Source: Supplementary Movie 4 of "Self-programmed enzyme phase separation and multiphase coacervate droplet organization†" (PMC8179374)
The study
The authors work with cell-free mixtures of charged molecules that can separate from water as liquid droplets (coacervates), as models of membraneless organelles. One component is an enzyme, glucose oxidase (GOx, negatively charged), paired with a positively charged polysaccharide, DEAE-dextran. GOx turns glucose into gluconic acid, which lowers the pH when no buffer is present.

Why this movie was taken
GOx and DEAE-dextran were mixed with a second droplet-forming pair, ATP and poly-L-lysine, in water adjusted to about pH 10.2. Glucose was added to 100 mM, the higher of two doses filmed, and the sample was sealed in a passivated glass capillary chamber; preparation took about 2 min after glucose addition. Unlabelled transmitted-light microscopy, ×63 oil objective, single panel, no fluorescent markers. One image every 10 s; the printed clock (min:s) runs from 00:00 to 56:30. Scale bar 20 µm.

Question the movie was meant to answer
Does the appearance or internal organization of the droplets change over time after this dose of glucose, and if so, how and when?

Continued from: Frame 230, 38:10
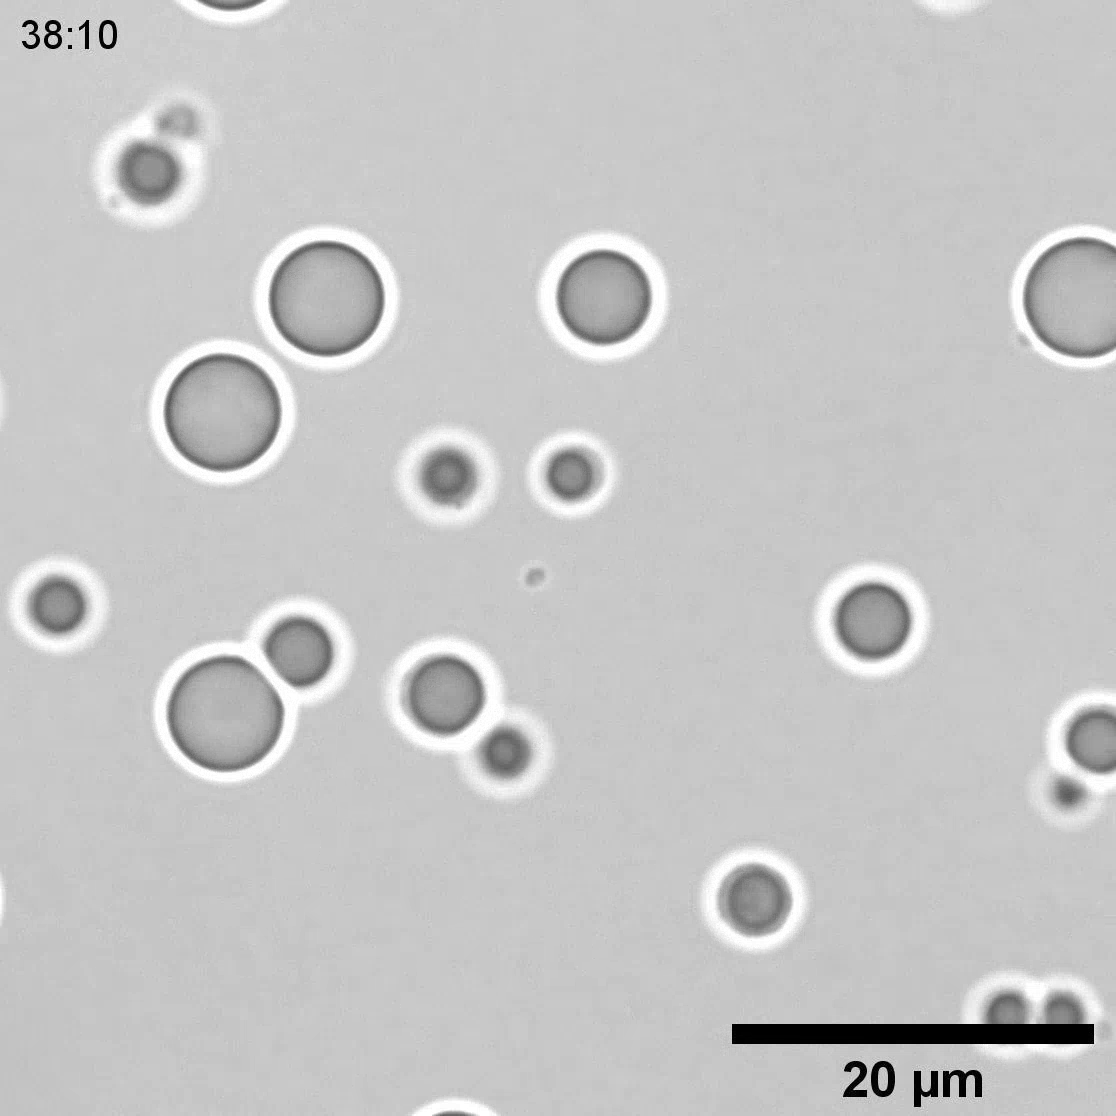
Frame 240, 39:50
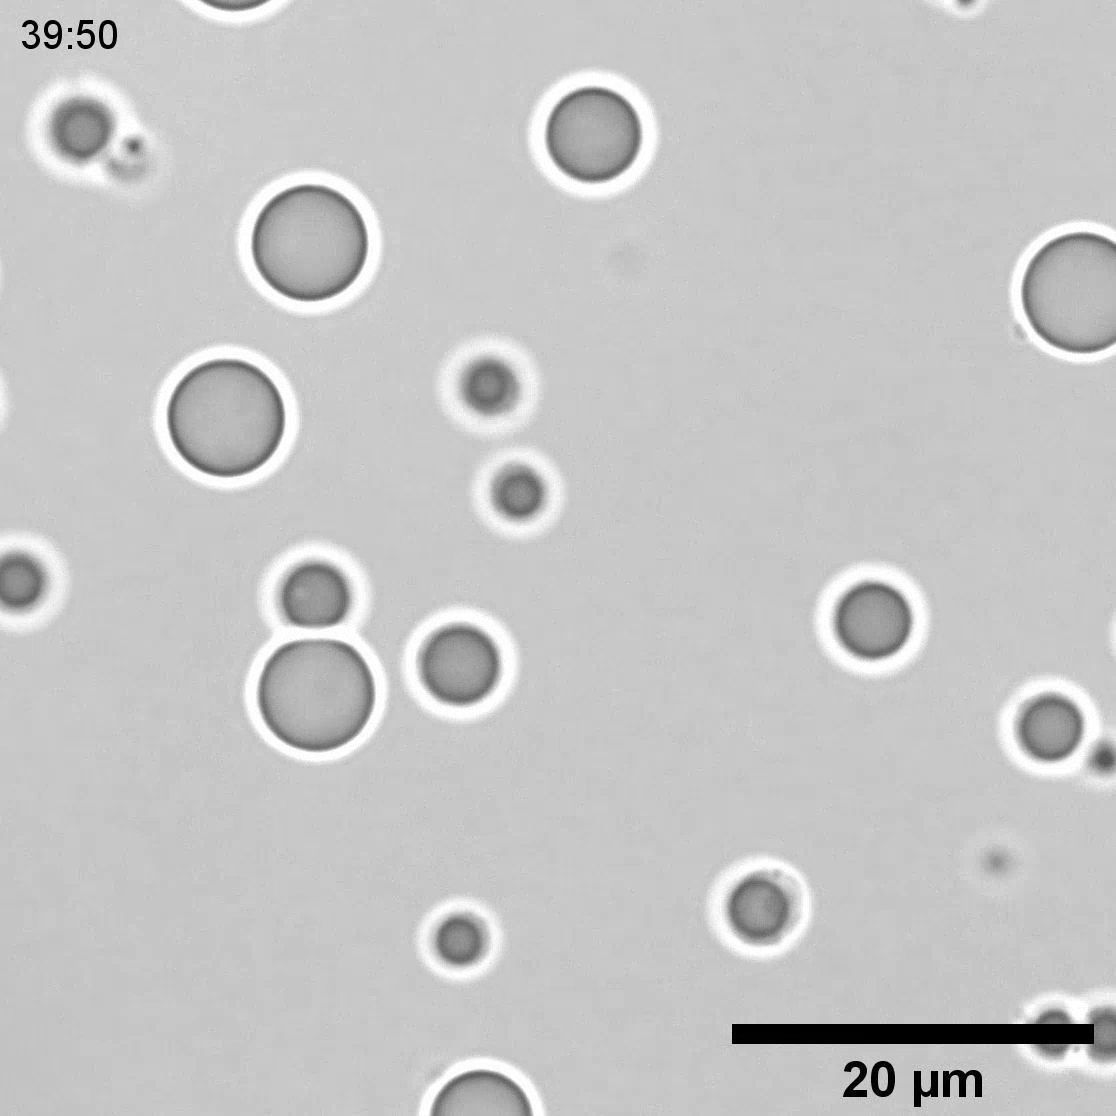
The single-phase state holds: the presumed ATP/poly-L-lysine droplets neither shrink nor regain shells, and the largest are still about 6.4 µm across. Their contacts remain mostly reversible. The mid-sized droplet loses its small companion by about 39:00, comes close to the lower-left pair, then moves off. The two small central droplets meet near 39:10 and are apart again by 39:50. Thermal motion and slight flow probably bring them together, while surface charge or a draining film prevents fusion.

The lower-left pair stays together as the smaller droplet moves over its partner. Their facing edges look flattened, consistent with weak adhesion across a thin liquid film, although overlapping halos may exaggerate this. A tiny paler spot shows inside the smaller one from 39:10 and shifts its place; it could be attached residue turning over the surface or a minute pocket of dilute phase.

The upper-left cluster swings to the opposite side of its droplet yet remains attached, and resolves into one or two dark grains on a paler rounded body. The lower-right droplet that held the bright pocket shows a granular, crescent-like fringe where its pale rim persisted, so this is more likely leftover shell material turning into view than a returning fluid shell. Both could be GOx-containing precipitate, but their composition is unknown.

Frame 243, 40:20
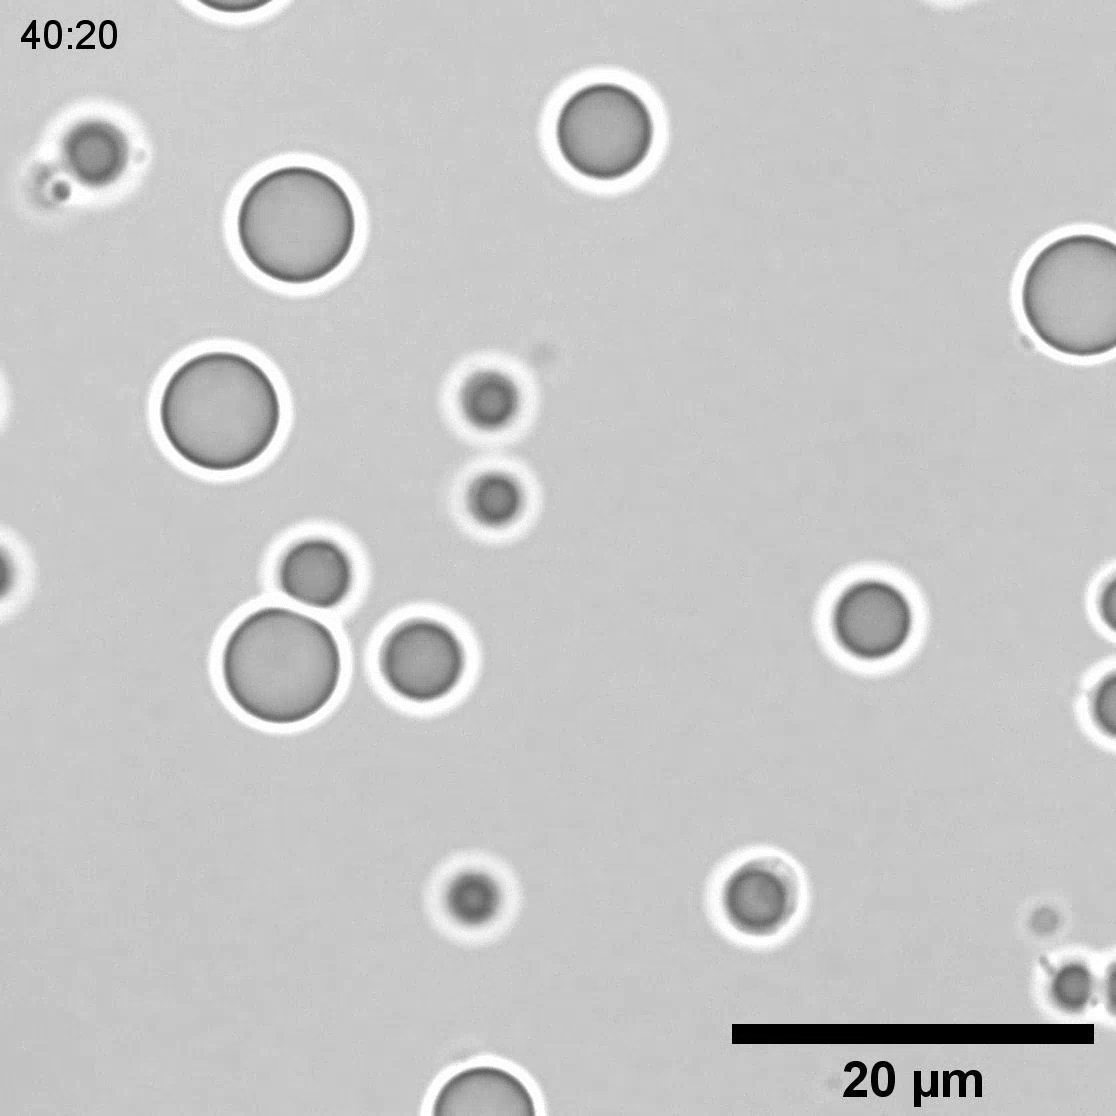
The system stays in its single-phase state over these 30 s: the presumed ATP/poly-L-lysine droplets remain round, the largest still about 6.4 µm across, and no fluid shell returns.

The lower-left pair now tilts as its smaller droplet shifts around the larger one, and the flattened facing edges turn with the contact. That fits a mobile thin-film contact, though a flattening made by overlapping halos would turn too. The mid-sized droplet comes close to the larger partner by 40:10, stays round, and has eased back by 40:20.

The upper-left cluster sweeps roughly 110° around its droplet while remaining attached. Thermal rotation of a body this size in a watery medium could produce that in half a minute, so no active process is needed. The lower-right droplet keeps its granular fringe on nearly the same side, which favours persistent attached material, possibly GOx-rich, though its composition remains unknown.

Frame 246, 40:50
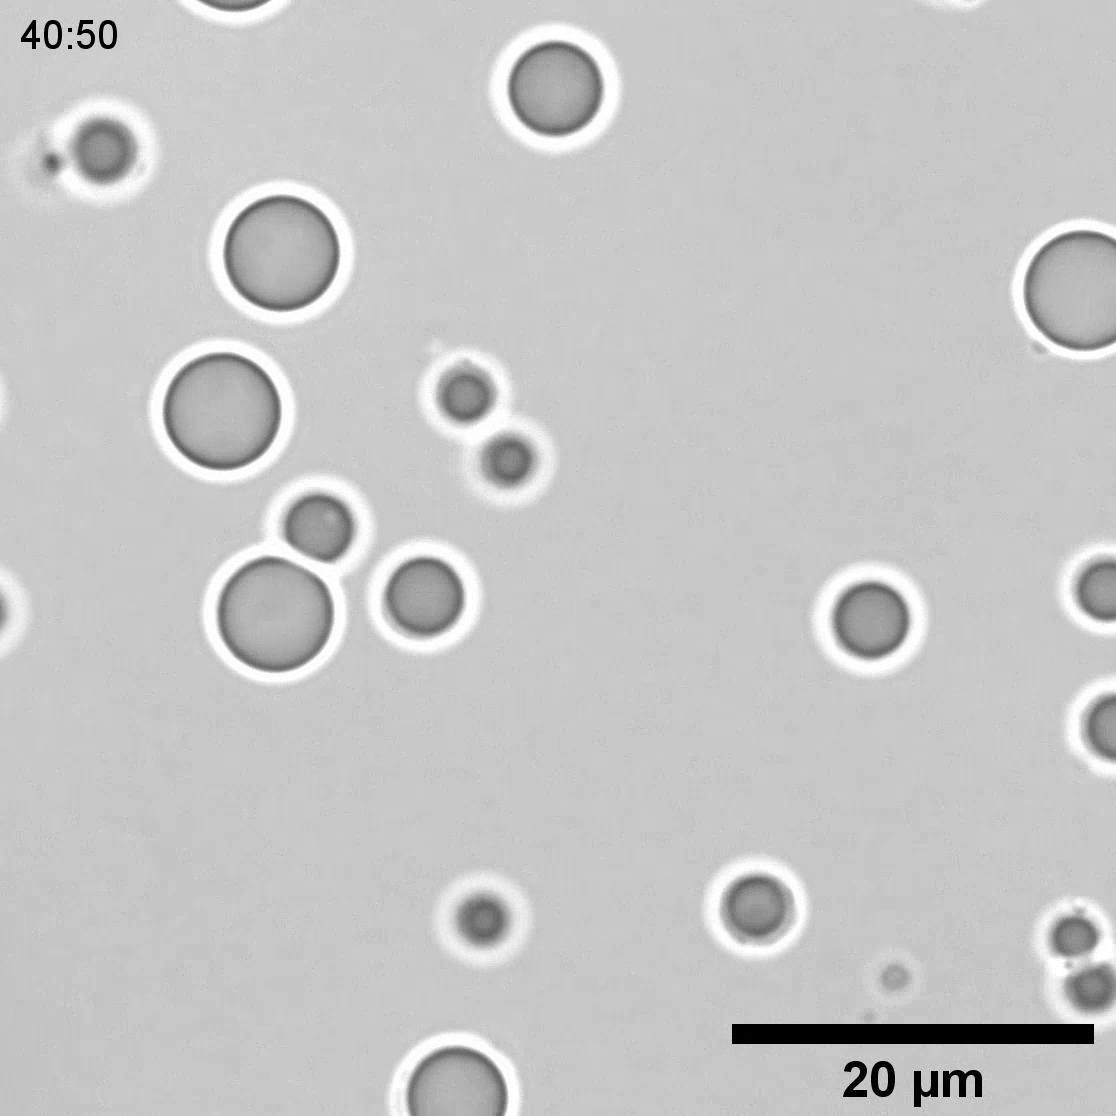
The condensed phase remains a single stable liquid over these 30 s: the presumed ATP/poly-L-lysine droplets keep their round outlines and sizes, and no shell returns. The tiny paler spot inside the smaller droplet of the lower-left pair, barely visible at 40:20 and 40:30, is faint again at 40:40 and clearer at 40:50. Coming and going within tens of seconds fits one small body turning through focus, either residue on the surface or a minute pocket of dilute phase, better than new condensation, so it is not evidence of renewed internal separation.

The pair stays joined without fusing and travels almost 3 µm along with the nearby mid-sized droplet, while the large droplet above barely moves, which suggests local flow or shared hydrodynamic drag. The two small central droplets draw close again but remain distinct. The lower-right droplet's granular fringe becomes less conspicuous, more likely through rotation than dissolution in so short a time.

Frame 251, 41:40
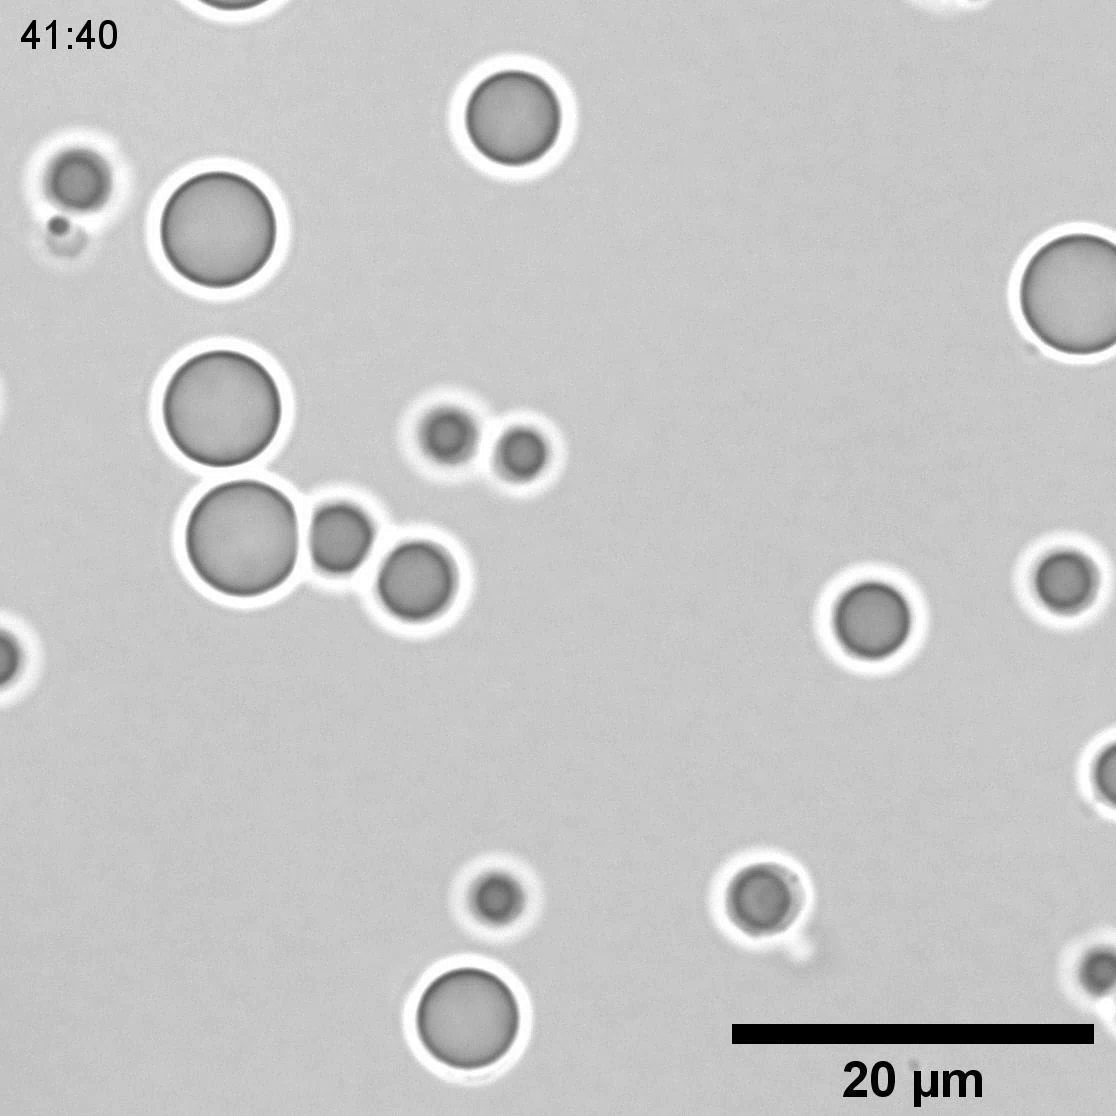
The system stays in its single-phase state: no shell returns, and the presumed ATP/poly-L-lysine droplets keep their size. The pale spot in the smaller paired droplet crosses to the other side at 41:00 to 41:10 without growing, then is out of sight from 41:20, as expected of a small body turning with or over the droplet rather than renewed internal separation.

The droplets assemble into a loose chain. The lower-left pair pivots until its smaller member sits beside the larger, which rises almost to the big droplet above, while the mid-sized droplet meets the smaller one by 41:30. The two small central droplets, about 6 µm apart at 41:00, close to about 4.2 µm between centres by 41:40. None fuse, so a stabilizing film or surface charge probably still resists coalescence. The two large droplets remain round where their halos meet, whereas the older contact stays flattened. This modestly favours real adhesion there, although a height difference could distort that edge.

The upper-left cluster swings beneath its droplet, again showing a dark grain on a paler body. The lower-right droplet shows a small pale projection, perhaps attached residue or a passing particle.

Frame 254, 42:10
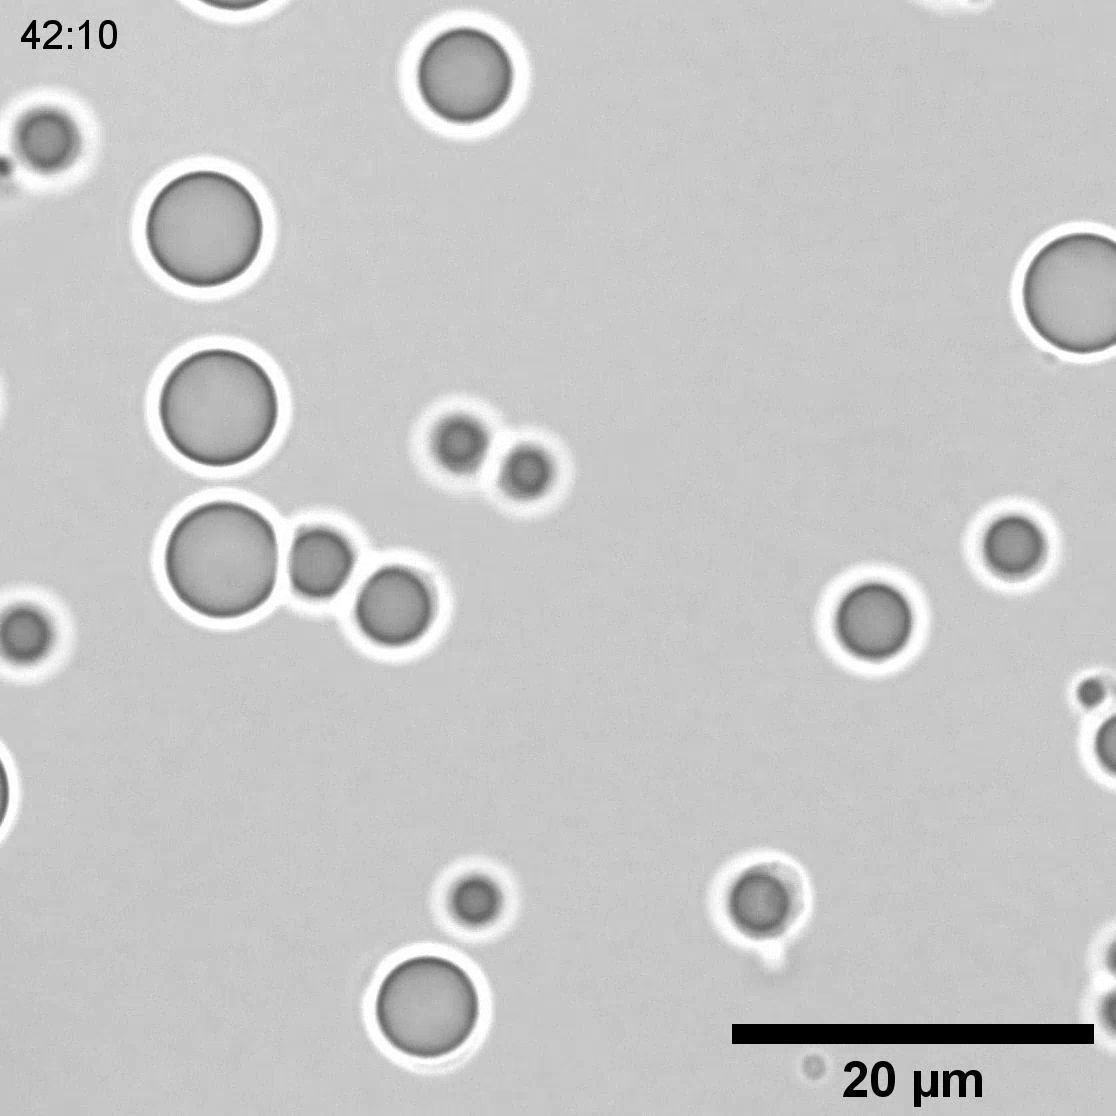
The condensed phase stays a single stable liquid, with no returning shell and no visible change in droplet size, while its contacts sort into brief and lasting ones. The two large stacked droplets separate again, their gap widening from under 1 µm to about 2 µm, so they never adhered. The other three droplets in the chain keep their spacing and drift together by about 1 µm. The mid-sized droplet has now held its place beside the smaller one since 41:30, and their facing edges also look flattened, so it may have joined through the same kind of thin-film adhesion, though overlapping halos still limit that reading.

The two small central droplets tumble around each other without fusing. The lower small droplet meets its large neighbour at 42:00 and leaves by 42:10, a purely transient encounter.

The pale projection on the lower-right droplet swings around its surface but remains attached, favouring residue over the passing particle I suggested. The granular fringe is visible again, supporting rotation rather than dissolution; its composition remains unknown.

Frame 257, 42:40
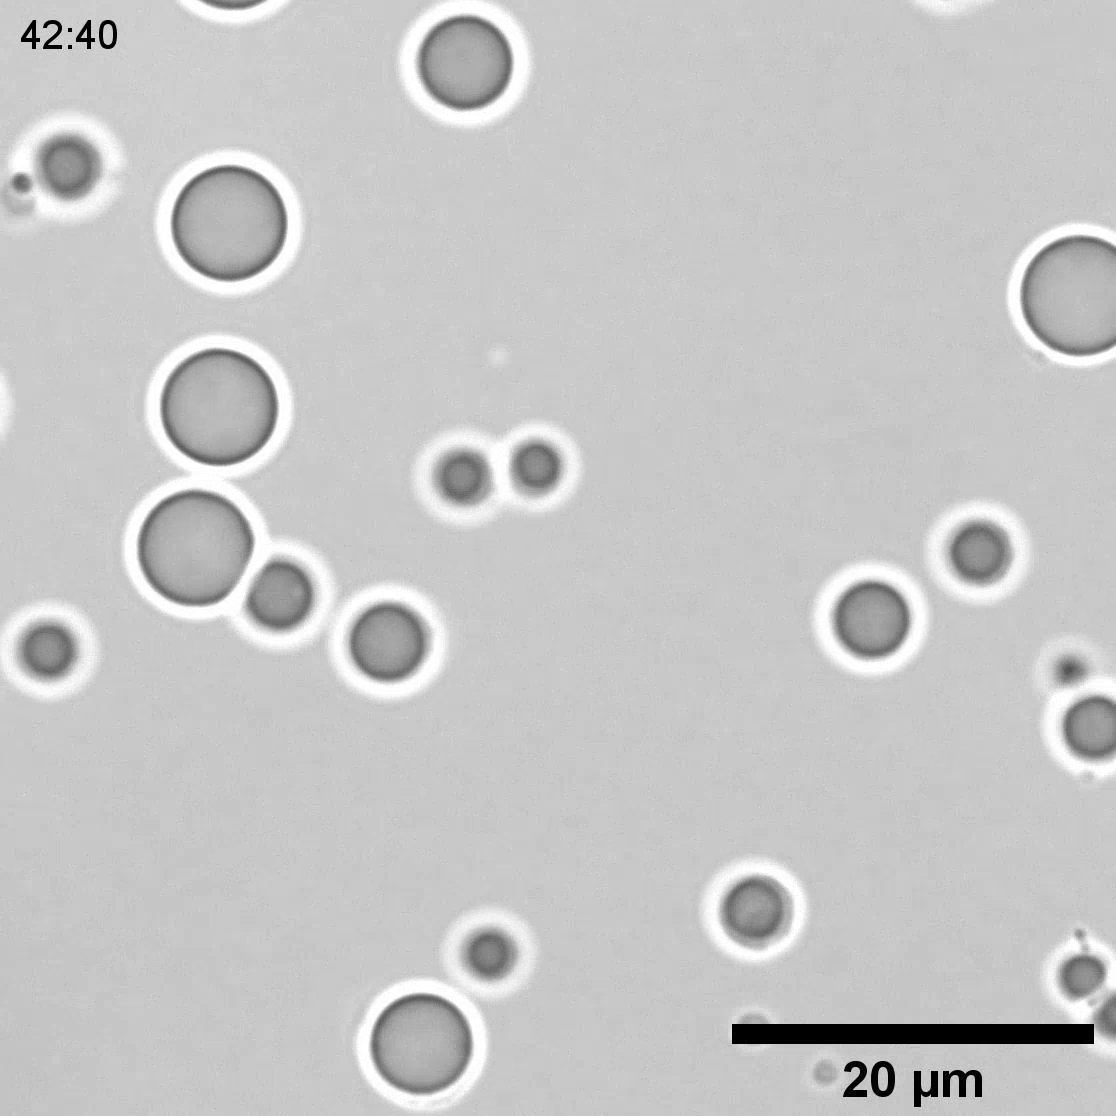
The condensed phase stays a single stable liquid, with round droplets of unchanged size and no returning shell, while one contact that looked lasting dissolves. The mid-sized droplet backs away from the smaller paired droplet, their gap opening from about 0.6 to 2.5 µm by 42:40. My suggestion that it had joined by thin-film adhesion now looks wrong. The original pair keeps its spacing and flattened contact as it pivots, so its attachment remains exceptional.

The pale spot returns inside the smaller paired droplet at 42:20, shifts by 42:30 and is faint by 42:40. Repeated recurrence favours a persistent body turning in and out of view, either surface residue or a tiny dilute pocket. It does not grow, so it still gives no sign of renewed phase separation.

The pale projection leaves the lower-right droplet by 42:20 and drifts off, so it was at most weakly bound; its composition remains unknown.

